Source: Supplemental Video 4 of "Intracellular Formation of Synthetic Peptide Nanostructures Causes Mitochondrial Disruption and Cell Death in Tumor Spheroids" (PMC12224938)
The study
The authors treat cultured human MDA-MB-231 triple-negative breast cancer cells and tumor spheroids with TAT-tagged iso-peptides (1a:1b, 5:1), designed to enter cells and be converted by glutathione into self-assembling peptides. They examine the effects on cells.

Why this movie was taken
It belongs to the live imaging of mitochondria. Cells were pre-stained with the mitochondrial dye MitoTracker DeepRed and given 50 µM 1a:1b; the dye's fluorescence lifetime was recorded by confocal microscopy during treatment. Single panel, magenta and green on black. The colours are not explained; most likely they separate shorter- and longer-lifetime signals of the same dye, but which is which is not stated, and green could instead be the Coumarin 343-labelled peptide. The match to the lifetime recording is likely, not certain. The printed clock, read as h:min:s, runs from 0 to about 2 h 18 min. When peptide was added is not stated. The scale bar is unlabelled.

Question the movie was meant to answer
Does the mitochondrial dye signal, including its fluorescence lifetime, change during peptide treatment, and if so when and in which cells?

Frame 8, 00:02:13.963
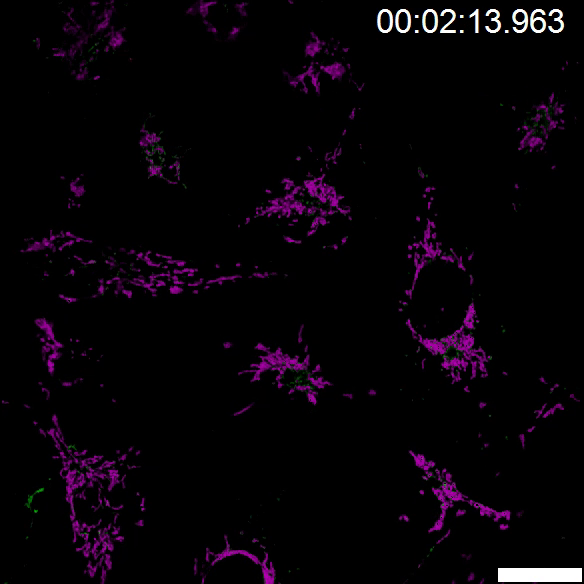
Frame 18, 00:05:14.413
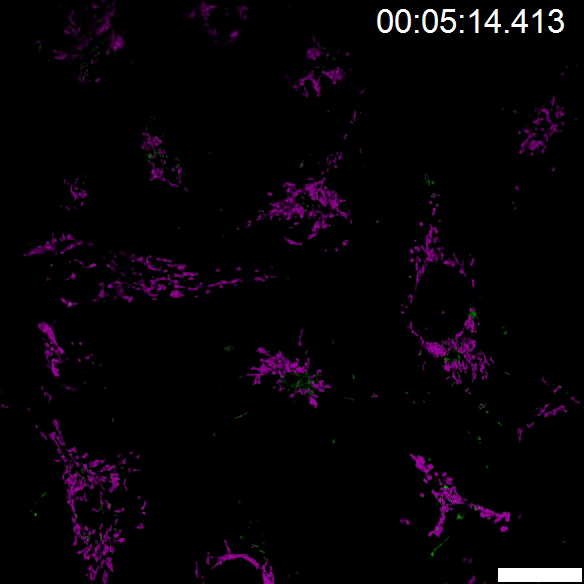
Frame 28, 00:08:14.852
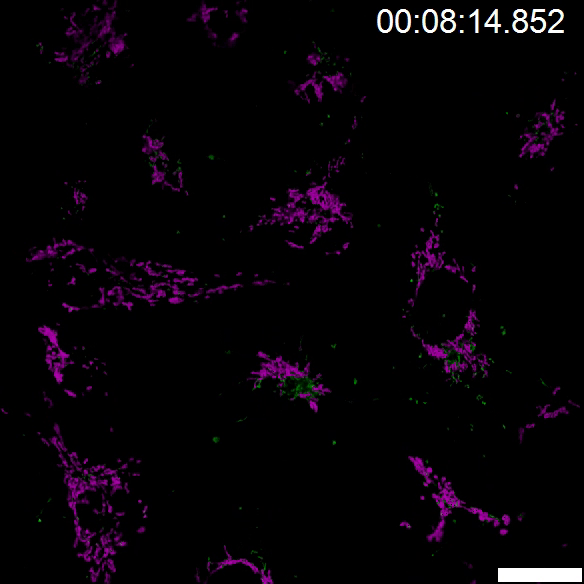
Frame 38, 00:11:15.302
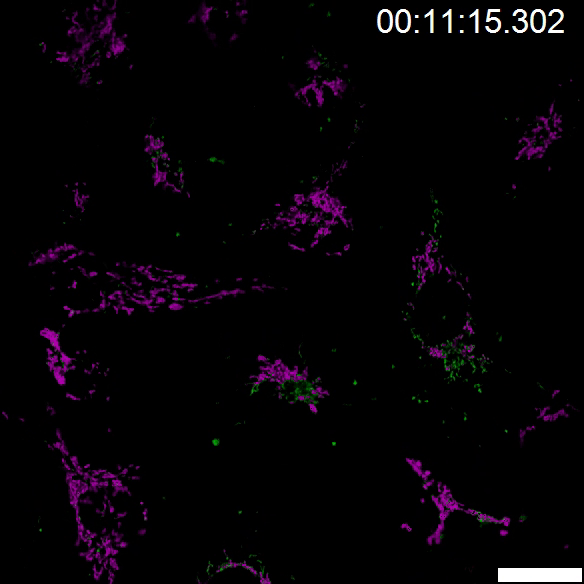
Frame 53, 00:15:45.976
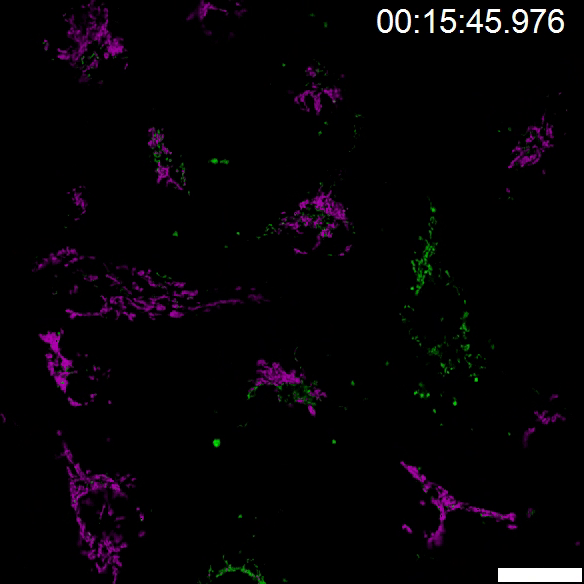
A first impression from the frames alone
A cell that partly switches early goes back to the original class and becomes the most resistant cell. In the frames this cell is dim and visibly mixed between about 2 and 16 min, with many second-class spots through its network. By about 24-28 min it is brighter and mostly original-class, and it stays mostly unconverted to the end. Isolated reversals were noted in the branched cell, but here most of a network seems to recover and the cell then outlasts its neighbours. Inference: sublethal partial depolarisation followed by recovery, perhaps with an induced defence (glutathione synthesis, peptide export, removal of damaged mitochondria). Refocusing, or low early brightness biasing the lifetime, is a serious alternative because brightness rises as the class reverts.

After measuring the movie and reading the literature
Some mitochondria switch dye state, then switch back
In 1 of 12 cells scored, up to about a third of the visible mitochondrial pixels gradually took on the altered dye signal and went back to the original within about 10 minutes, but this movie cannot tell recovery from the microscope sampling a slightly different height, and it gives no sign that the event made the cell resistant.

The tests that would decide this case, photon-matched lifetimes, z-stacks and a reversible potential dye, cannot be run on the published movie. What follows is the limit of the pixels.

MitoTracker Deep Red marks mitochondria. Magenta is the starting lifetime class and green the later one. Most cells turn green and then fade. The reader noticed a small cell that turned partly green and came back.

It did, in part. Its green share jumps from 0.07 to 0.21 at 2:14, settles near 0.1, rises to 0.29 near 13 min and is about 0.05 from 23 min. At most a third of its pixels were green. Sites green at frame 48 were not green at 1:29, half were at frame 43, and 2% were at frame 108; 7% had gone dark. At equal displayed brightness this cell was 40% green while six other regions were 0-3%. Sites in three converting cells mostly stay green under the same tracking.

Of 12 regions, 3 show a reversible excursion above 0.2, but 2 of those are abrupt and end exactly when the holdout's first pulse starts, as several cells dim. The microscope refocused on each frame. The first pulse is therefore most likely a change of sampled height, and it shows that such a change can flip most green sites in one step. Only 1 of 12 shows a gradual excursion. A four-cell focus proxy explains a quarter of it or less, or half with a generous slope; but one neighbour alone, with that slope, predicts all of the rise and a third of the fall. I put a true dye change in the same mitochondria at about 0.4.

The resistance claim is not supported. Of two survivors, one had no early pulse; two cells with early pulses converted later; across 12 regions rho is 0.16. Population oxygen use at this dose falls with no rebound. Nothing measured potential, glutathione or export. Depolarisation lengthens the lifetime of a related dye, whereas the source's phasor plot seems to place green at the shorter lifetime, contrary to its label; that reading needs the raw data.

The paper prints this field at four times but the passages read describe only the forward shift. The nearest opened paper, PMC12700901, already shows lifetime-reported falls and recoveries with another dye. What is left as new is one slow, partial excursion in one peptide-treated cell, with focus unresolved. The authors could settle it with per-pixel lifetimes from their original photon data, 0 to 45 min, and a repeat with z-stacks.

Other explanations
1. Focus or height explains both pulses: about 40%. For: above, plus detrended green share versus UL brightness 0.65, top ring 0.59, elongated 0.54. Against: the slow proxy barely tracks the pulse (r 0.12); UL was dim at the first pulse and bright at the second.
2. Low photon counts mis-sort pixels: about 10% as main cause. For: green is always enriched in dim pixels. Against: brightness-matched excess; UL loses green while dimming. Display brightness is not a photon count, because photons outside the gates are dropped.
3. Sublethal depolarisation with recovery and induced defence: about 7%. For: reversal and long survival. Against: no early-pulse/survival relation; the other survivor had no early pulse; no potential, glutathione or export measured; population oxygen use at 50 uM falls steadily with no rebound (Figure 5b); in my reading Figure S27b puts green on the shorter-lifetime side, the wrong direction for a self-quenched dye losing potential.
4. Peptide bleed-through into green: under 5%; in the Video 3 overlap 0-2% of green pixels are bright in peptide and dim in MitoTracker. Not tested at this cell.
5. Survival from low peptide uptake: open; Figure 6 shows little cyan here by eye at low resolution.

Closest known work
PMC12700901 (opened) is nearest: a far-red mitochondrial dye whose lifetime rises on depolarisation; time-lapse lifetime imaging shows sudden falls in potential followed by recoveries. Same: reversible mitochondrial lifetime excursions. Differs, and all that is left as new: MitoTracker Deep Red, a toxic self-assembling peptide, a slow excursion in one cell. PMC12224938 (source, opened): same field, forward shift only. PMC8537913 (opened): lifetime separation of red dyes; does not address this. From abstracts only: PMC4613209, potential decrease after sublethal Photofrin treatment with reversible proteasome arrest in surviving cells; PMC3897641, transient depolarisation then normalisation in viral infection; PMC8410835, reversible sublethal damage in tumour cells attacked by T cells.

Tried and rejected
- 'Dim pixels simply look green': rejected as sole cause.
- 'Green parts just vanished': rejected; 7% of tracked sites dark by frame 108.
- Peptide bleed-through: rejected in the Video 3 overlap only.
- Early pulse predicts survival: no relation in 12 regions, a weak test.
- Bleaching as the cause of the frame-8 dimming: unlikely; ungated MitoTracker in the next field rose from 5153 to 5730 thousand units over frames 6 to 8, and this cell later brightened.
- Focus as cause of the second pulse: tested by proxy, not rejected; the UL-only upper estimate reaches the observed rise.
- Limits: the 48-frame sites were chosen while green, which favours finding a return, though the whole-cell share shows the same pulse; other cells are boxed regions that may include neighbours; two-dimensional tracking; compressed video.

